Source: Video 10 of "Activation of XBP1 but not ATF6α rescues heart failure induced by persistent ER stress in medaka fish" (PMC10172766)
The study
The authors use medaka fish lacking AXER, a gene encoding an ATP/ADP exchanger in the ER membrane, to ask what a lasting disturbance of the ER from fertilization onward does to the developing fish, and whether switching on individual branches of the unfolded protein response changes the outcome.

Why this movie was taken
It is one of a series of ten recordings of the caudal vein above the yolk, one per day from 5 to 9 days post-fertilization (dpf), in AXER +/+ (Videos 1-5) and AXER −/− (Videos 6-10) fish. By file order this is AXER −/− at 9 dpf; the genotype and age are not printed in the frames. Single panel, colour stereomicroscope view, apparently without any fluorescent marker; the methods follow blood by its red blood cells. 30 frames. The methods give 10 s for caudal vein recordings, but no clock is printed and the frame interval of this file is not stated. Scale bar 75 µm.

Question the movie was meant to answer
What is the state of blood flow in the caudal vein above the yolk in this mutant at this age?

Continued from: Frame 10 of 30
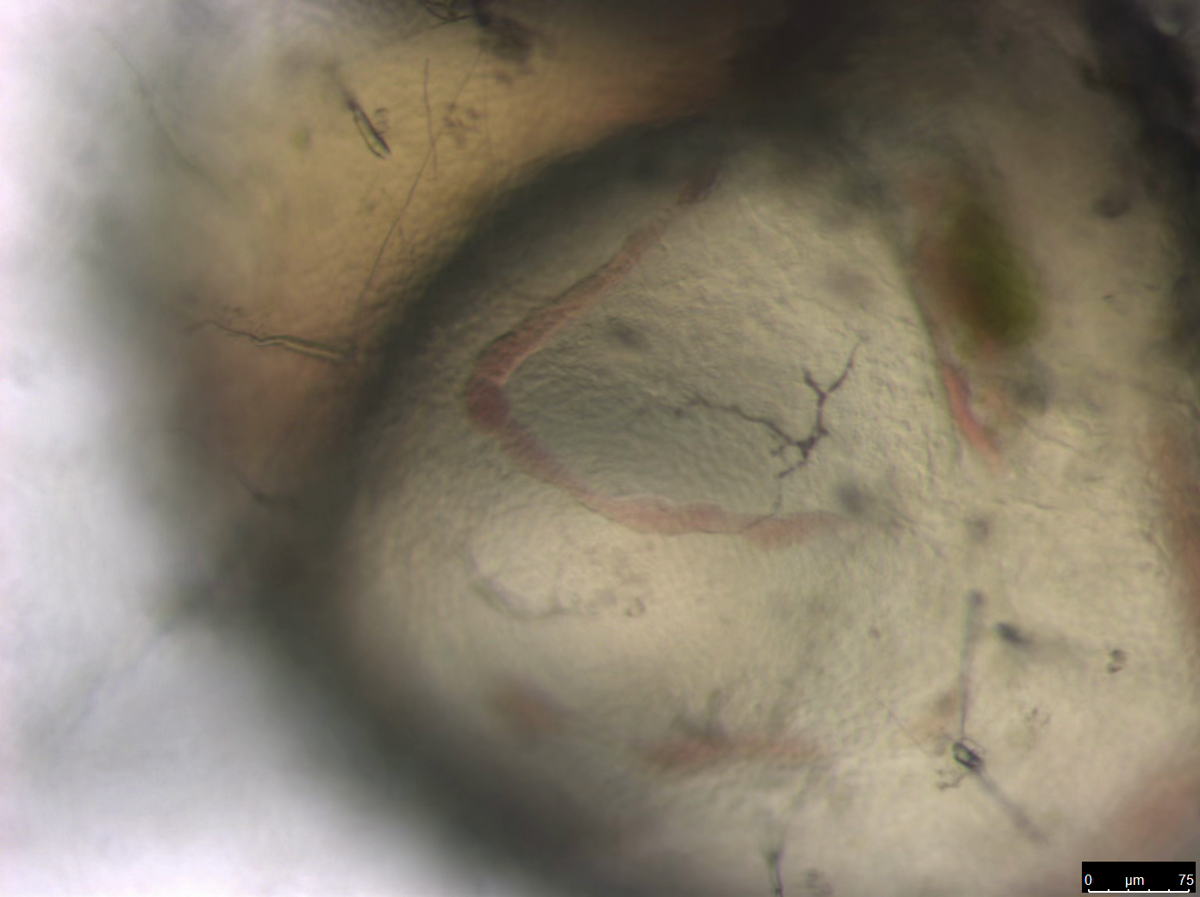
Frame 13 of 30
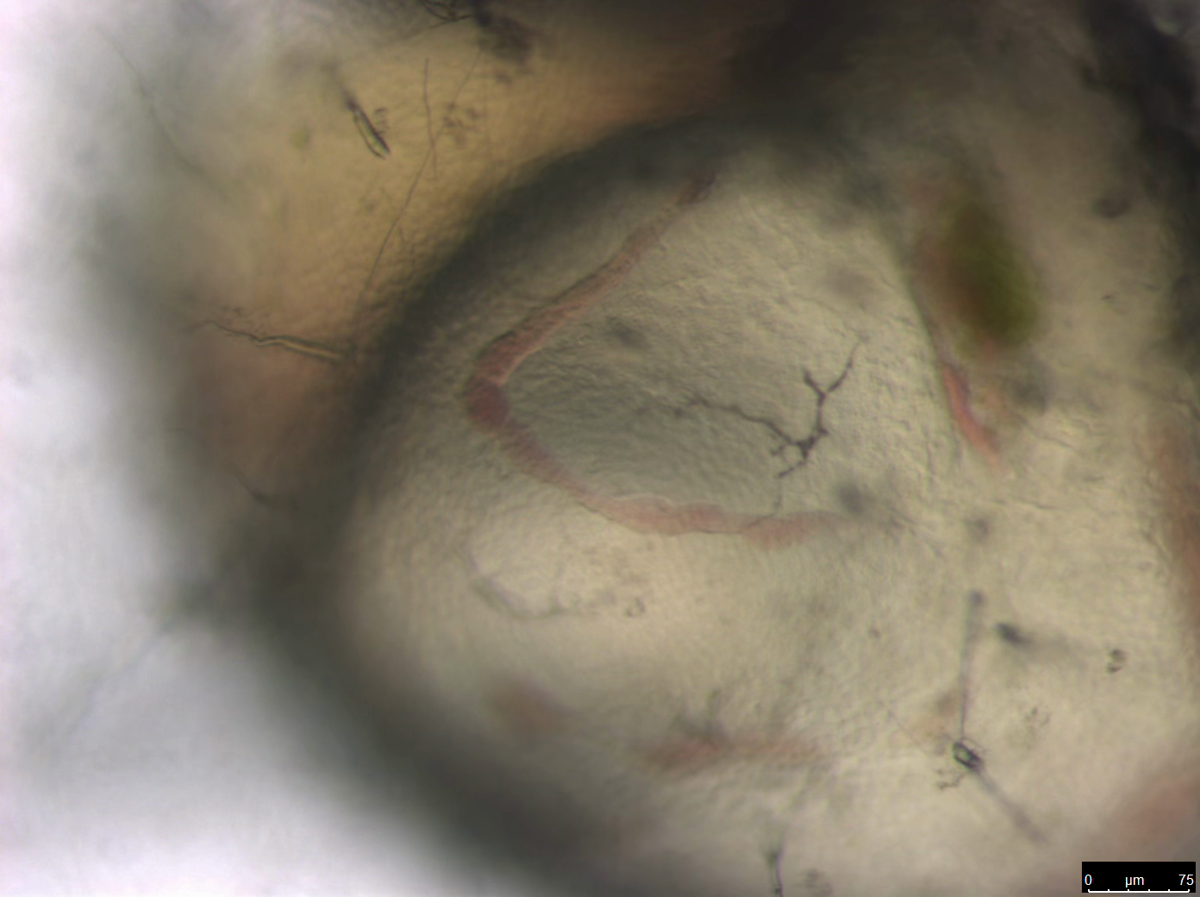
The red cells do not move as the margin tissue goes from dark to bright, completing another cycle of the probable heartbeat. The packed bend and scalloped lower limb keep their width and density, and the mottling between them keeps its pattern, so blood is neither passing through nor being gathered here.

The pale stretch near the shadowed margin stays in place. A plasma gap carried by flow would have moved on, so this is probably a thin or deeper part of the vein.

The slight shading changes in the upper limb match those of the tissue beside it. They therefore give no evidence of cells jostling within the column, and the reading of a standing column is strengthened.

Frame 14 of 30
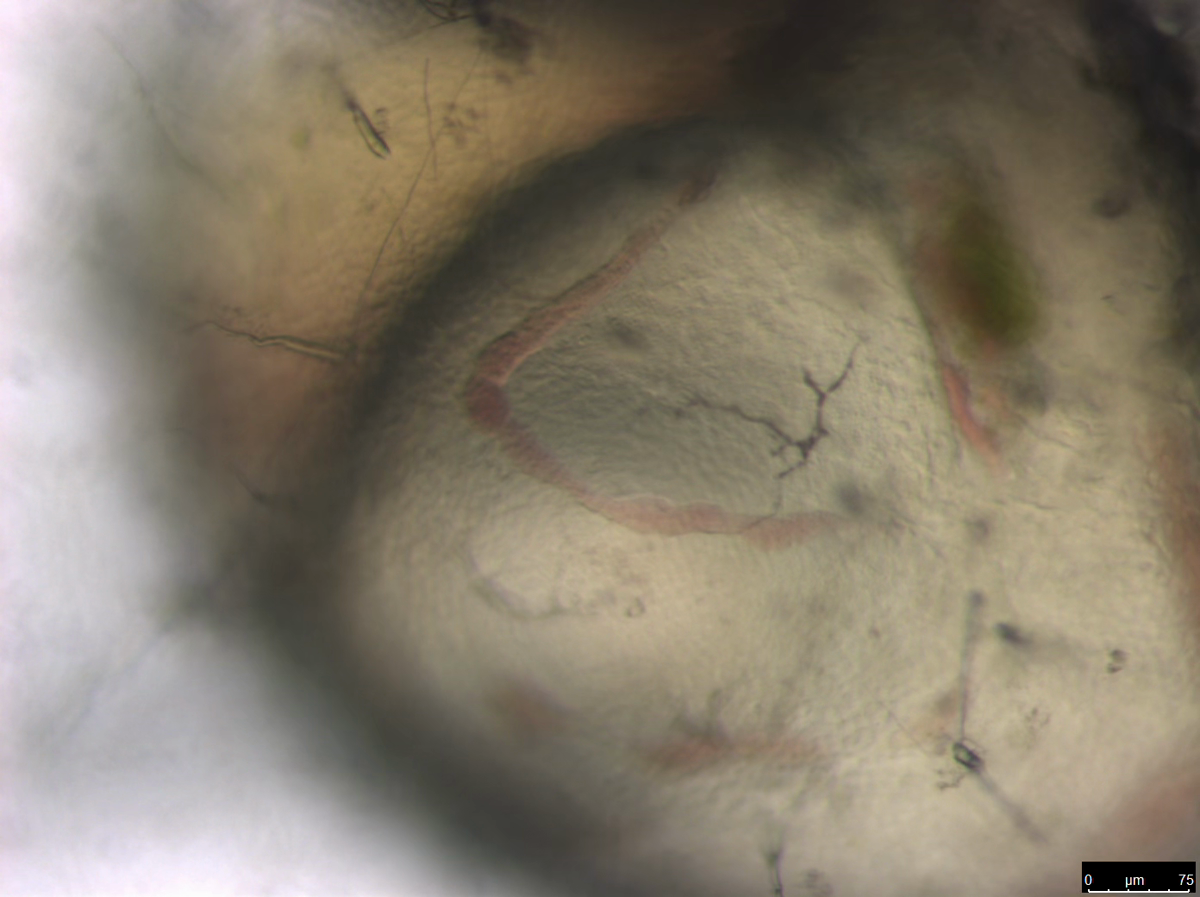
The red cells hold their arrangement from the upper limb through the packed bend to the scalloped lower limb, so no blood passes through the segment. The vein keeps its width, as a vessel without a visible venous pulse would.

The column by the shadowed margin darkens a little together with the tissue around it, as the probable heartbeat moves off its bright phase. Nothing in the red cells changes with it.

The dense patch at the bend is probably a standing cluster of cells where the vein turns sharply, though a thicker blood path there would look the same. Stasis can let red cells settle or aggregate, but this view does not show whether they are stuck together or only resting.

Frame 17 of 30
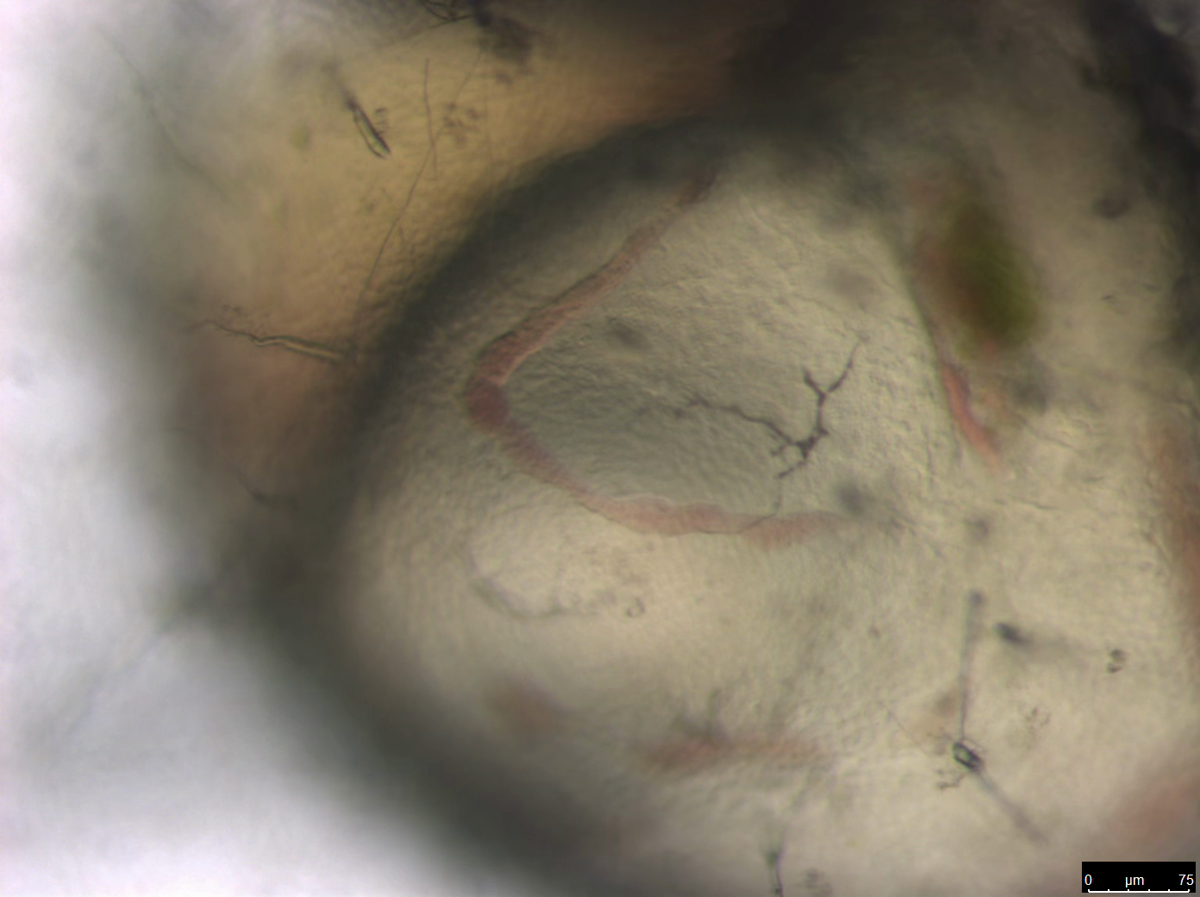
The red cells remain fixed through one more full cycle of the margin's rhythm. No clump in either limb has crept along the vein, and the packed bend and paler stretch keep their density, so slow transport is excluded as well as fast transport at this resolution.

A creeping column would carry its grain gradually along, while fast blood would scramble it. The grain does neither, which leaves blood that is at rest.

The rhythm beside the upper limb continues at about the same spacing as before. Probably the heart is still contracting regularly, so the failure lies in moving blood around the circuit and not simply in a heart that has stopped.

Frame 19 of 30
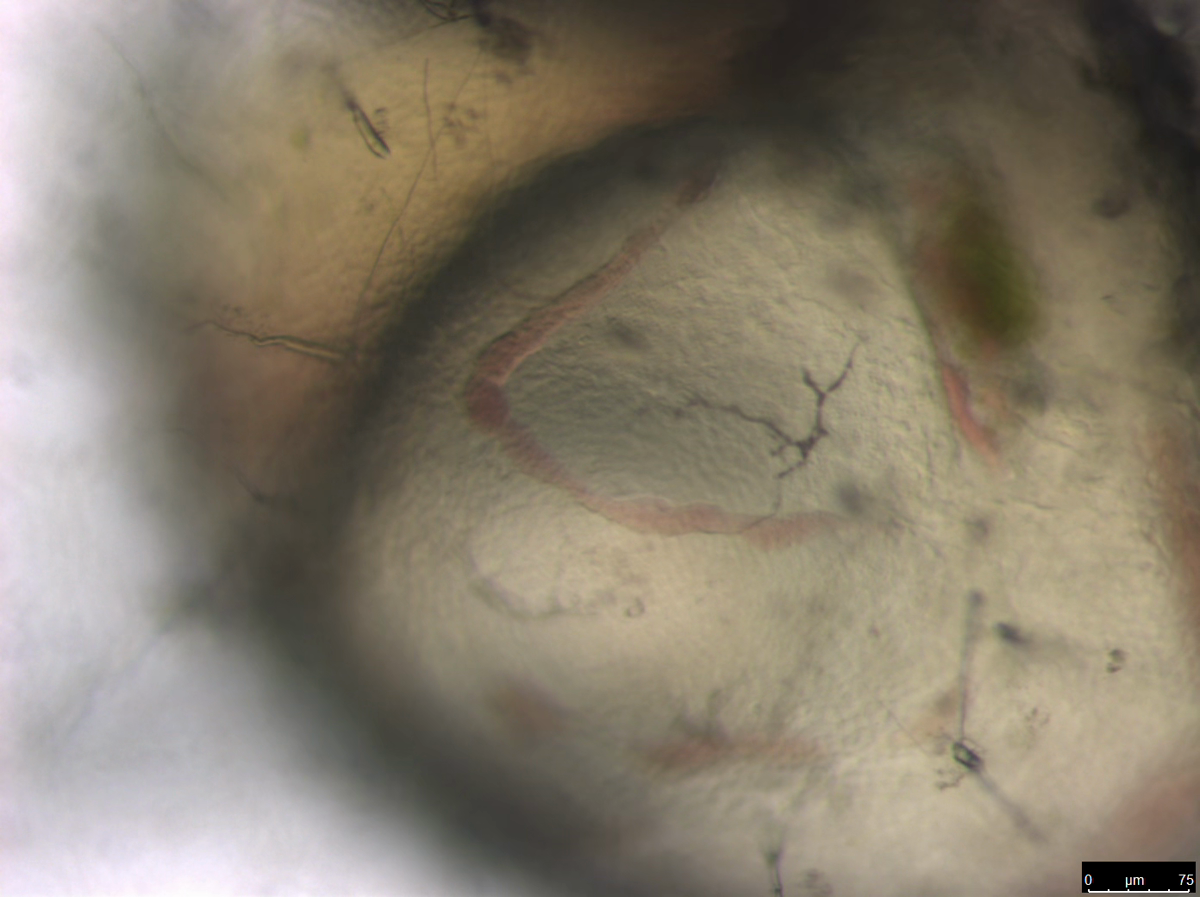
The red cells do not advance, and the column keeps its width and cell pattern from the bend to the scalloped lower limb. The end patch and the paler stretch near the shadowed yolk margin stay where they are, darkening with the tissue around them as the probable heartbeat leaves its bright phase.

The other haemoglobin-rich places, beside the body and lower on the yolk, also keep their fine pattern. Blood is therefore standing in every vessel that is sharp enough to judge, which suggests a failure of the wider circulation more than a plug in this one vein. A block farther along a shared path could still do this.

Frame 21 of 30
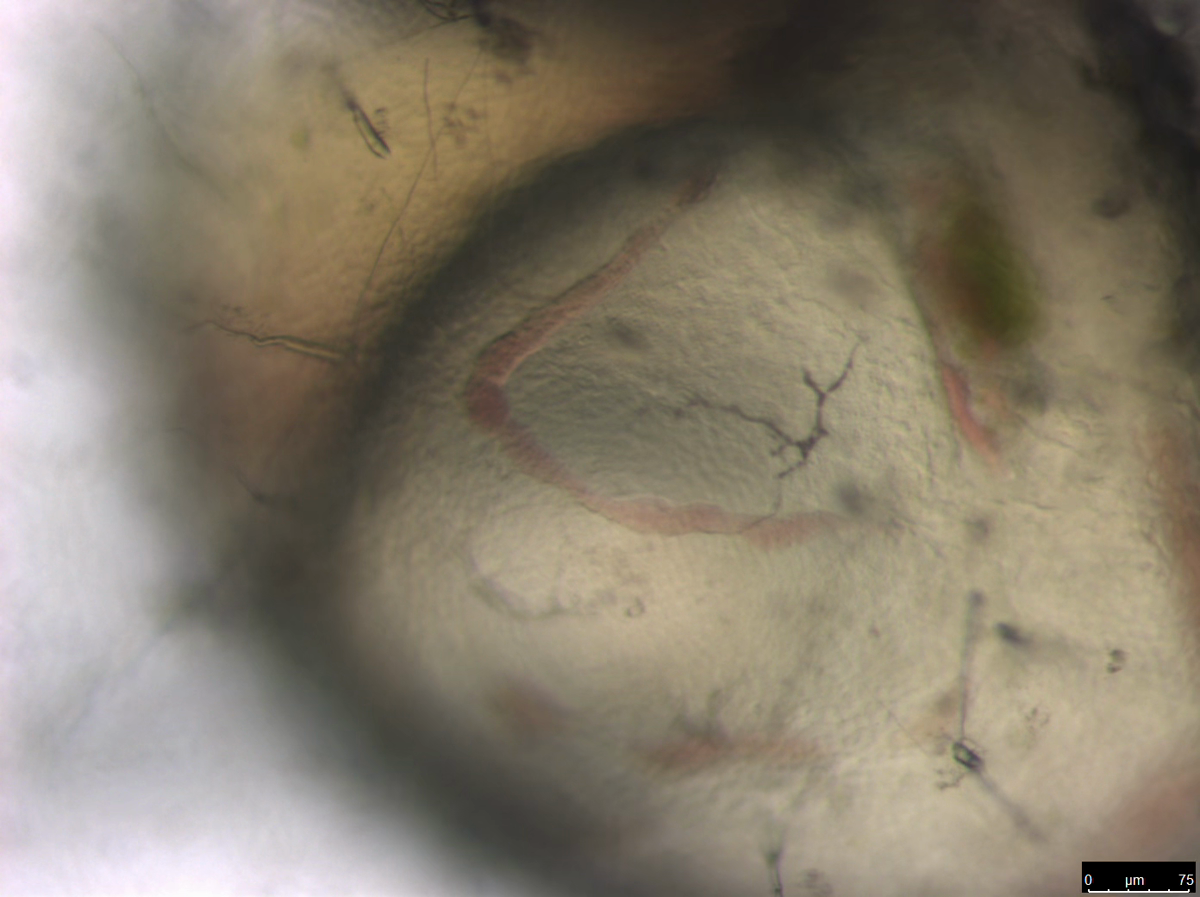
The red cells again keep their places, and the packed bend and scalloped lower limb hold their width and density. The tissue at the shadowed yolk margin has returned to its bright phase, and the upper limb brightens with it without any change in the arrangement of its cells.

Both limbs are equally still. The upper limb had seemed more changeable only because it crosses tissue that moves with the probable heartbeat, while the lower limb lies over quiet yolk.

The column thus shows no exchange of cells across several beats. Even weak flow should have displaced some clump by now, so blood here is at rest or very close to it.

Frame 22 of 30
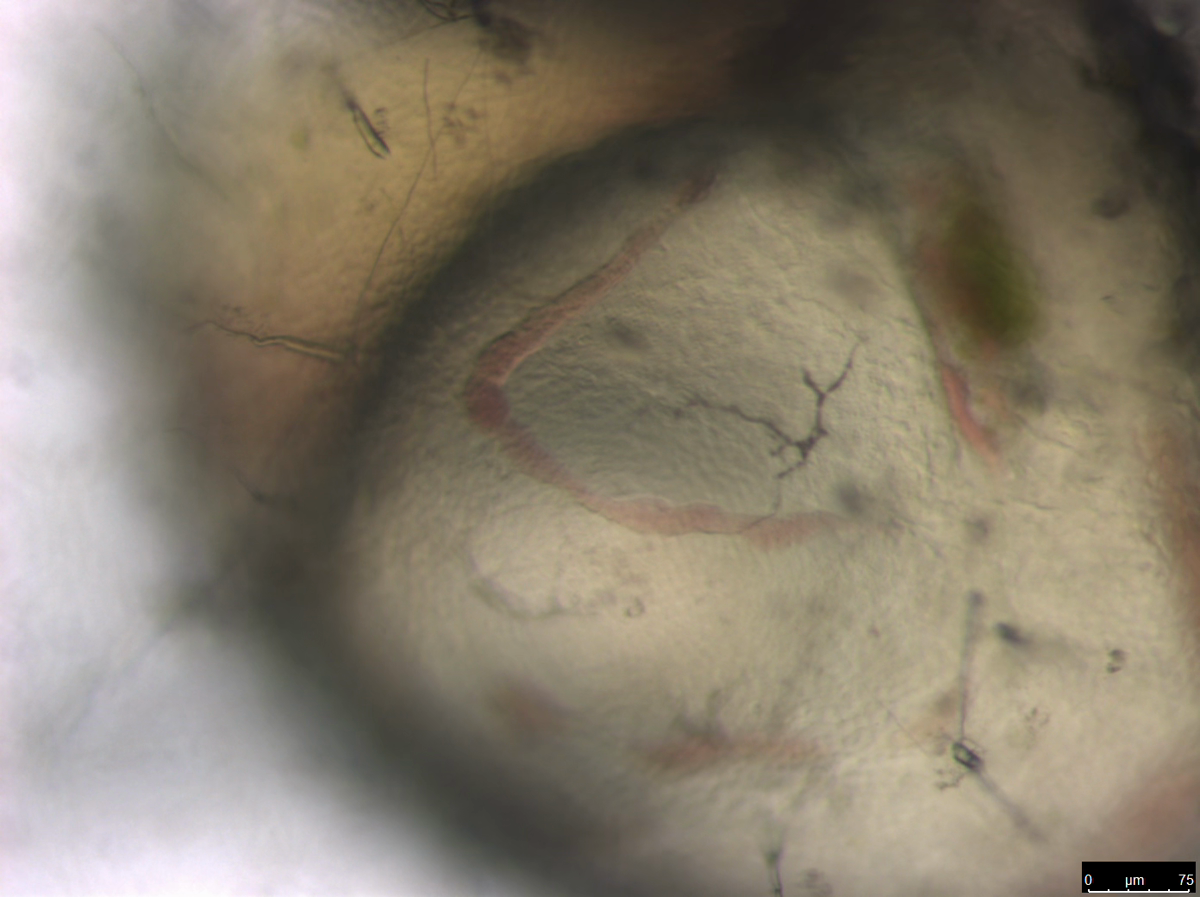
The red cells made no advance over this interval. The mottling of the upper limb near the bend keeps its pattern, and the vein stays filled to the same width down to the scalloped lower limb.

The densest red cell patch still begins abruptly at the turn. If blood were passing, new cells would have to recreate the same fine pattern on both sides of the bend at every step, which is implausible. The patch is better explained as cells standing at a sharp turn, where the blood path may also be thicker.

The vein remains open and filled, so the standstill is not due to a collapsed vessel in this stretch.

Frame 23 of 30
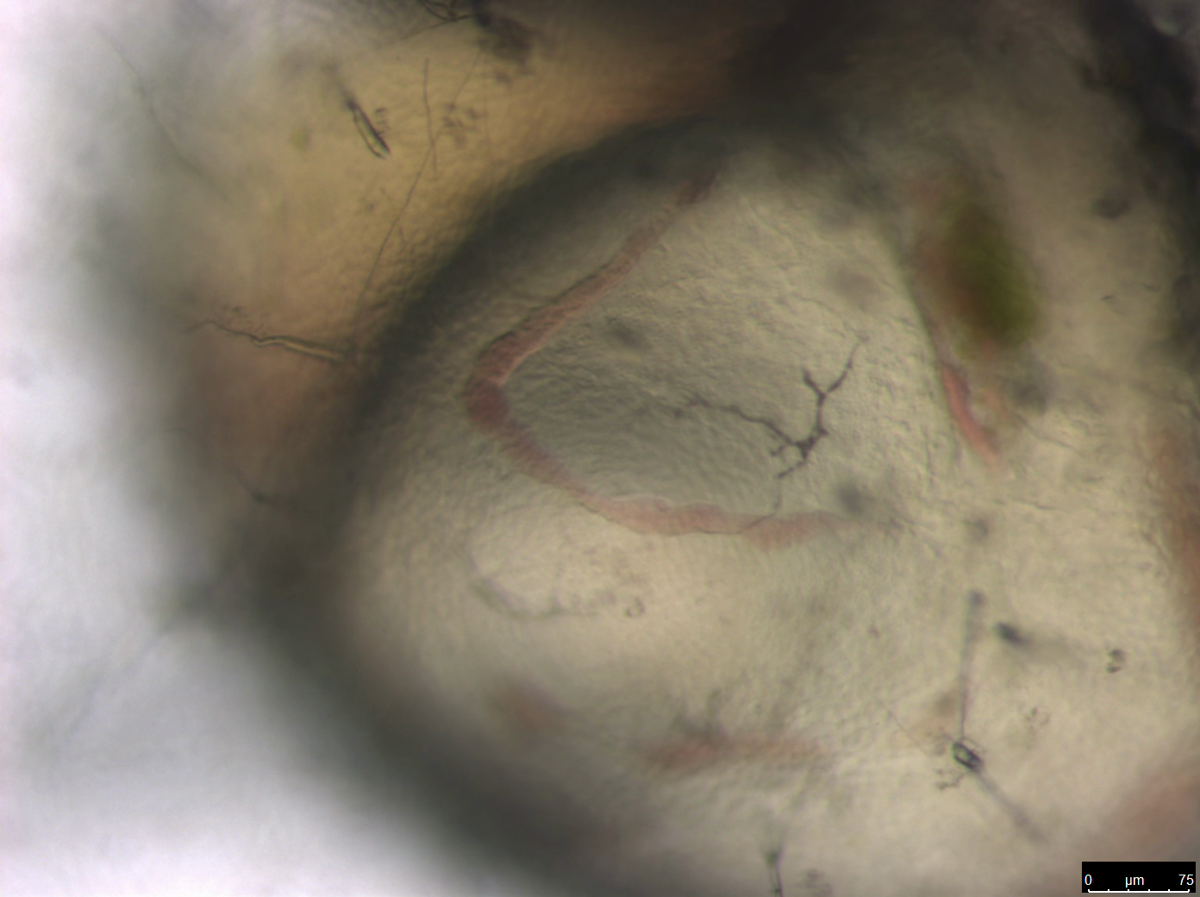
The red cells stay still, and the vein neither gains nor loses blood. The packed bend, the paler stretch beyond it and the scalloped lower limb keep their width and density, and the grain of the upper limb repeats without rearrangement.

The margin tissue dims again as its rhythm moves on, inside and outside the vein together. No red cells respond to it.

The steady outline shows that the endothelial tube keeps its calibre in this interval, with no local constriction or swelling. A vein fed by pulses of blood might widen slightly with each one, but venous pulses are often too weak to see, so the fixed cells are the stronger sign of stasis.

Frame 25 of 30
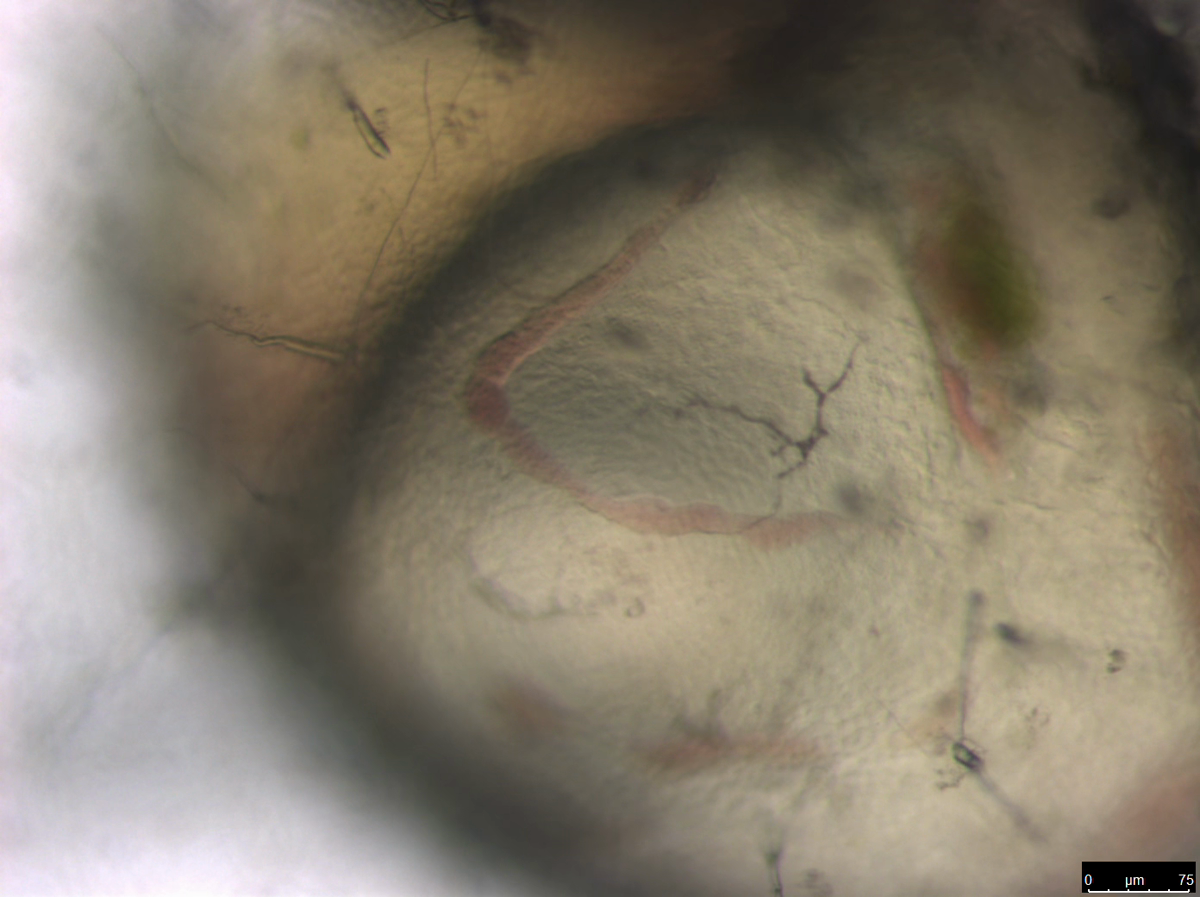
The red cells again make no advance, and their pattern is kept from the upper limb through the packed bend to the scalloped lower limb. Blood therefore does not move through the segment.

The stretch by the shadowed yolk margin brightens along with the tissue beside it, as the probable heartbeat returns to its bright phase. Its haemoglobin tint shows no paling that stands out from ordinary variation, so cells are neither passing nor rocking there.

The persistence of this rhythm makes an isolated twitch of the embryo an unlikely cause. Contraction without venous return would fit a heart that beats but fails to move blood, or one that pumps against a blocked or underfilled circuit.

